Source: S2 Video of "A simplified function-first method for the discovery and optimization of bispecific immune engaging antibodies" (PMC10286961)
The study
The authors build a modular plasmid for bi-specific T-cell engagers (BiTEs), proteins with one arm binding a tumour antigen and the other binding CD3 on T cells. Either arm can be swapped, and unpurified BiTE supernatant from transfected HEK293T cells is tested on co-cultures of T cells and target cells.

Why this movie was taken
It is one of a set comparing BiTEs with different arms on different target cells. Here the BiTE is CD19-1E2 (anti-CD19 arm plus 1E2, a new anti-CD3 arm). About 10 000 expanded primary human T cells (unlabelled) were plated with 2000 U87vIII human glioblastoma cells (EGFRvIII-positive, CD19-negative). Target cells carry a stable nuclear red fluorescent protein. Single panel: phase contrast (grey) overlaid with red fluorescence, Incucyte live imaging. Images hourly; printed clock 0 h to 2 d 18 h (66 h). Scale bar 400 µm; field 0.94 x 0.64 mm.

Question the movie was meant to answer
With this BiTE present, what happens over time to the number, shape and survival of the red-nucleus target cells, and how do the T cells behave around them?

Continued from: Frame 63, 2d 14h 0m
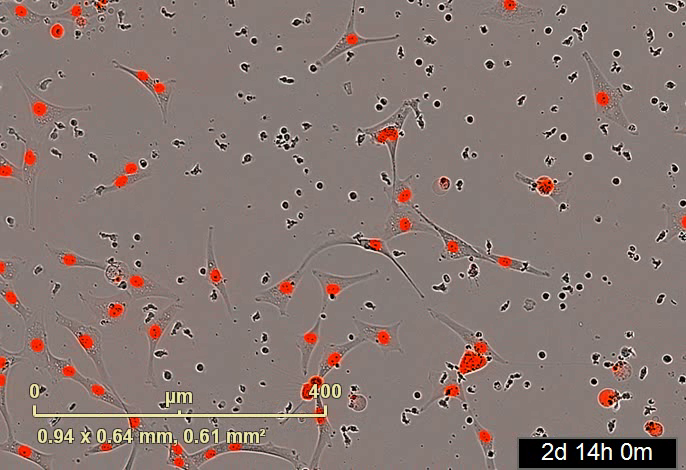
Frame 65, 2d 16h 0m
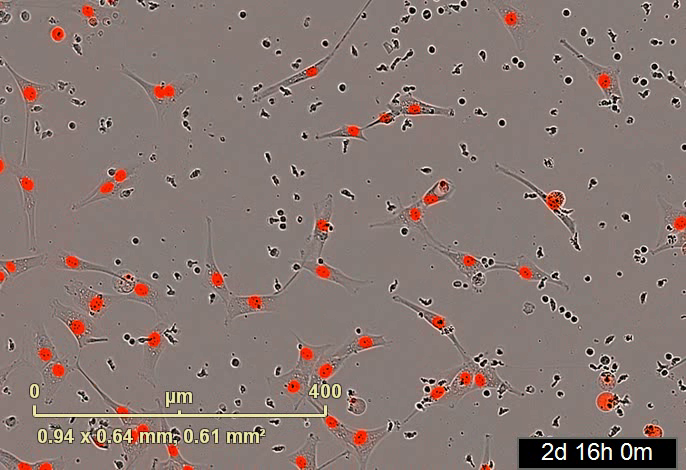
The glioma cells at lower right come through both contact and mitosis. The angular, red-filled body becomes a spreading pair with two nuclei by 63 h, and an hour later the tinted cytoplasm has cleared into compact nuclei, with T cells around the edges. The heavily contacted cell beside it did not divide; it keeps one compact nucleus and crawls away along its long process, so hours of contact did not kill it. The lower-centre pair respreads on the same schedule, confirming its division. In the upper-middle group, the earlier lobed mass has resolved into three nucleated cells in a chain, so the blebbing was probably mitotic.

The gliomas also stay motile: a central cell stretched about 200 µm from tip to tip at 62 h draws in its rear process and shifts about 60 µm within an hour. Another moves up against an old mottled body and appears to enclose it, perhaps engulfing a dead cell, though overlap would look similar.

About 50 red objects are now visible, including several dead ones, roughly double the start. T cells remain mostly dispersed, so this CD19-negative population is outgrowing its sporadic losses.

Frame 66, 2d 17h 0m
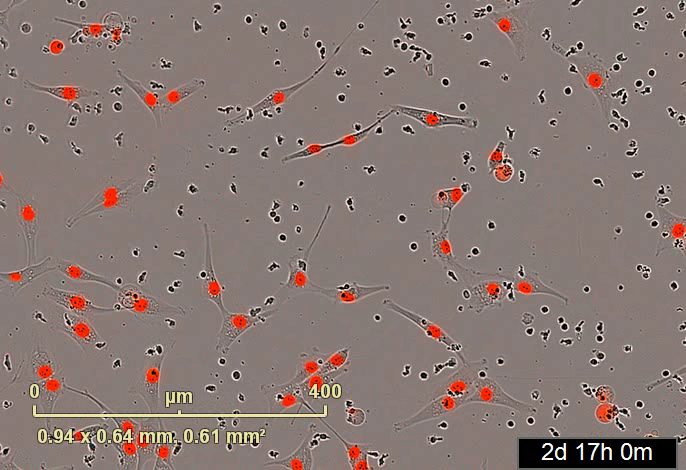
The glioma cells now mainly spread and migrate, and no new T-cell kill is evident as the movie nears its end. At upper left, touching nuclei at 64 h are now in two cells drawing apart with their own processes, probably daughters. A central cell shifts its body about 80 µm while its rear stays anchored as a long, thin tail, so forward motion outpaces rear detachment.

The new daughters at lower right have spread more widely with compact nuclei about 40 µm apart. Most T cells have left the right-hand daughter, while a small group still sits between the left one and another glioma; all three look healthy. The formerly heavily contacted cell nearby also keeps its nucleus and processes. These contacts were therefore not lethal, as expected without CD19 to hold the bridge.

One spindle cell pulls in its long processes and shifts about 100 µm, apparently dragging the mottled round body attached to it. It is now small and compact, so ordinary retraction or early injury both fit. The probable engulfing cell still holds its mottled body, though their relative positions changed, so firm adhesion remains possible. About 50 red objects remain.

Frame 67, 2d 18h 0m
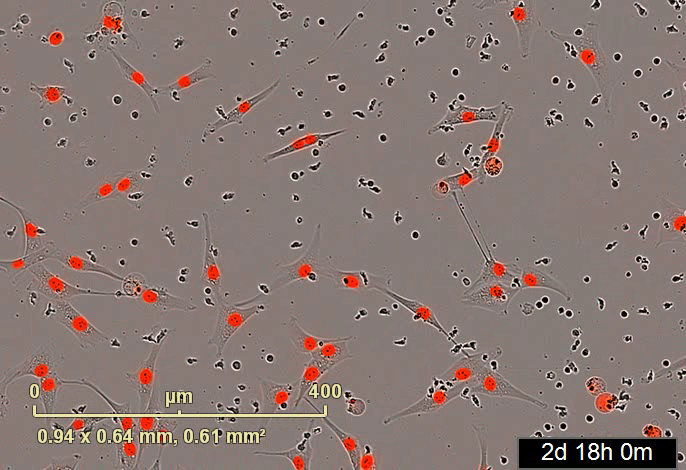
The glioma cells end the movie as a living, mobile population, with no general T-cell killing over 66 h. About 50 red objects remain, roughly double the start, including several dead ones.

The small compact cell attached to a mottled body has lengthened again with its nucleus intact, which favours ordinary retraction over the early injury I considered. At upper left, the touching nuclei have separated further, consistent with two daughters. Nearby, a spindle cell retracts into a compact, nucleated form with a T cell beside it; its fate stays open.

Adhesion still limits movement: a cell at upper centre moves away from its long tail, which had become thin and beaded, and leaves fragments of it behind, probably because the membrane tore before the rear adhesions released. Another glioma travels about 75 µm, trailing fine processes.

T cells remain dispersed. This outcome is what a need for CD19 binding predicts, but it is also what an inactive BiTE would give: in the companion movie CD19-1E2 leaves CD19-positive Raji cells growing too. Without a no-BiTE control, the movie also cannot show whether the engager caused any of the sporadic deaths.

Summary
A BiTE redirects T cells only when it bridges CD3 to an antigen on the target. U87vIII glioma cells lack CD19, so the anti-CD19 arm should have nothing to hold and contacts should not become lytic synapses. The gliomas behaved accordingly. For the first 24 h their number stayed near 24–28 while they attached, migrated and changed shape. Divisions became frequent from about 25–27 h, and red objects rose to about 35 at 36 h, 40–44 at 52 h and 50–55 at 61–66 h, including several dead cells and some edge traffic. In mitosis the nuclear red protein filled the rounded cell, then returned to compact daughter nuclei, usually within 1–2 h of their appearance. T cells stayed mostly dispersed and touched many gliomas that survived or divided. Deaths were sporadic. The best candidates for T-cell kills are a contacted cell at lower right that collapsed between 53 and 54 h, and cells at the top edge (47–48 h) and upper left (48–50 h) that broke up with small dark bodies against them.

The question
With this BiTE present, target number roughly doubles (compare 0 h with 66 h). The cells change from mostly broad or short shapes to longer, often interconnected spindles (39, 52 and 66 h), rounding mainly for division, and most survive. T cells crawl, touch targets transiently and form no large activation clusters; one lower-right cell with T cells packed on it from 51 to 61 h keeps its nucleus and crawls away, and its neighbour divides at 62–64 h. The movie answers clearly for number, shape and general survival, but only partly for why. In companion movies, F269-1E2 on the same U87vIII target gives T-cell rosettes and falling red counts (48 to 19), so the 1E2 arm and such T cells can kill when the other arm binds EGFRvIII. Similarly, an EGFRvIII/CD3 antibody activated T cells only with its target present (PMC5442391). However, CD19-1E2 also leaves CD19-positive Raji cells to expand, while CD19-OKT3 draws T cells around them, so this CD19-1E2 preparation may be inactive. Survival here therefore fits a need for CD19 binding without proving it, and without a no-BiTE control the cause of the sporadic deaths stays open.

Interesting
1. Gliomas divide little before about 25 h (one clear division at 6–7 h), then frequently. The same lag appears with CD19-OKT3 in a companion movie, so it is not special to 1E2. Recovery from plating, low-density growth delay or early T-cell cytokines could explain it. The lag is fairly certain, its cause is not. Test with a cell-cycle reporter in gliomas with and without T cells, and with T-cell-conditioned medium.

2. Dead, mottled bodies persist for many hours, and living gliomas carry them (50–52 h), drag them and appear to enclose one (63–65 h). Gliomas may bind or engulf corpses; adhesion is moderately sure, engulfment only a guess because of overlap. Test with a pH-sensitive corpse dye, confocal imaging and phosphatidylserine blockade.

3. Migrating gliomas keep long, anchored tails, and one leaves beaded fragments behind at 66 h. Rear adhesions may release too slowly, and the remnants might guide other cells. Retention is quite sure, tearing probable and guidance speculative. Test with membrane and paxillin labels, and with myosin II or calpain inhibition.

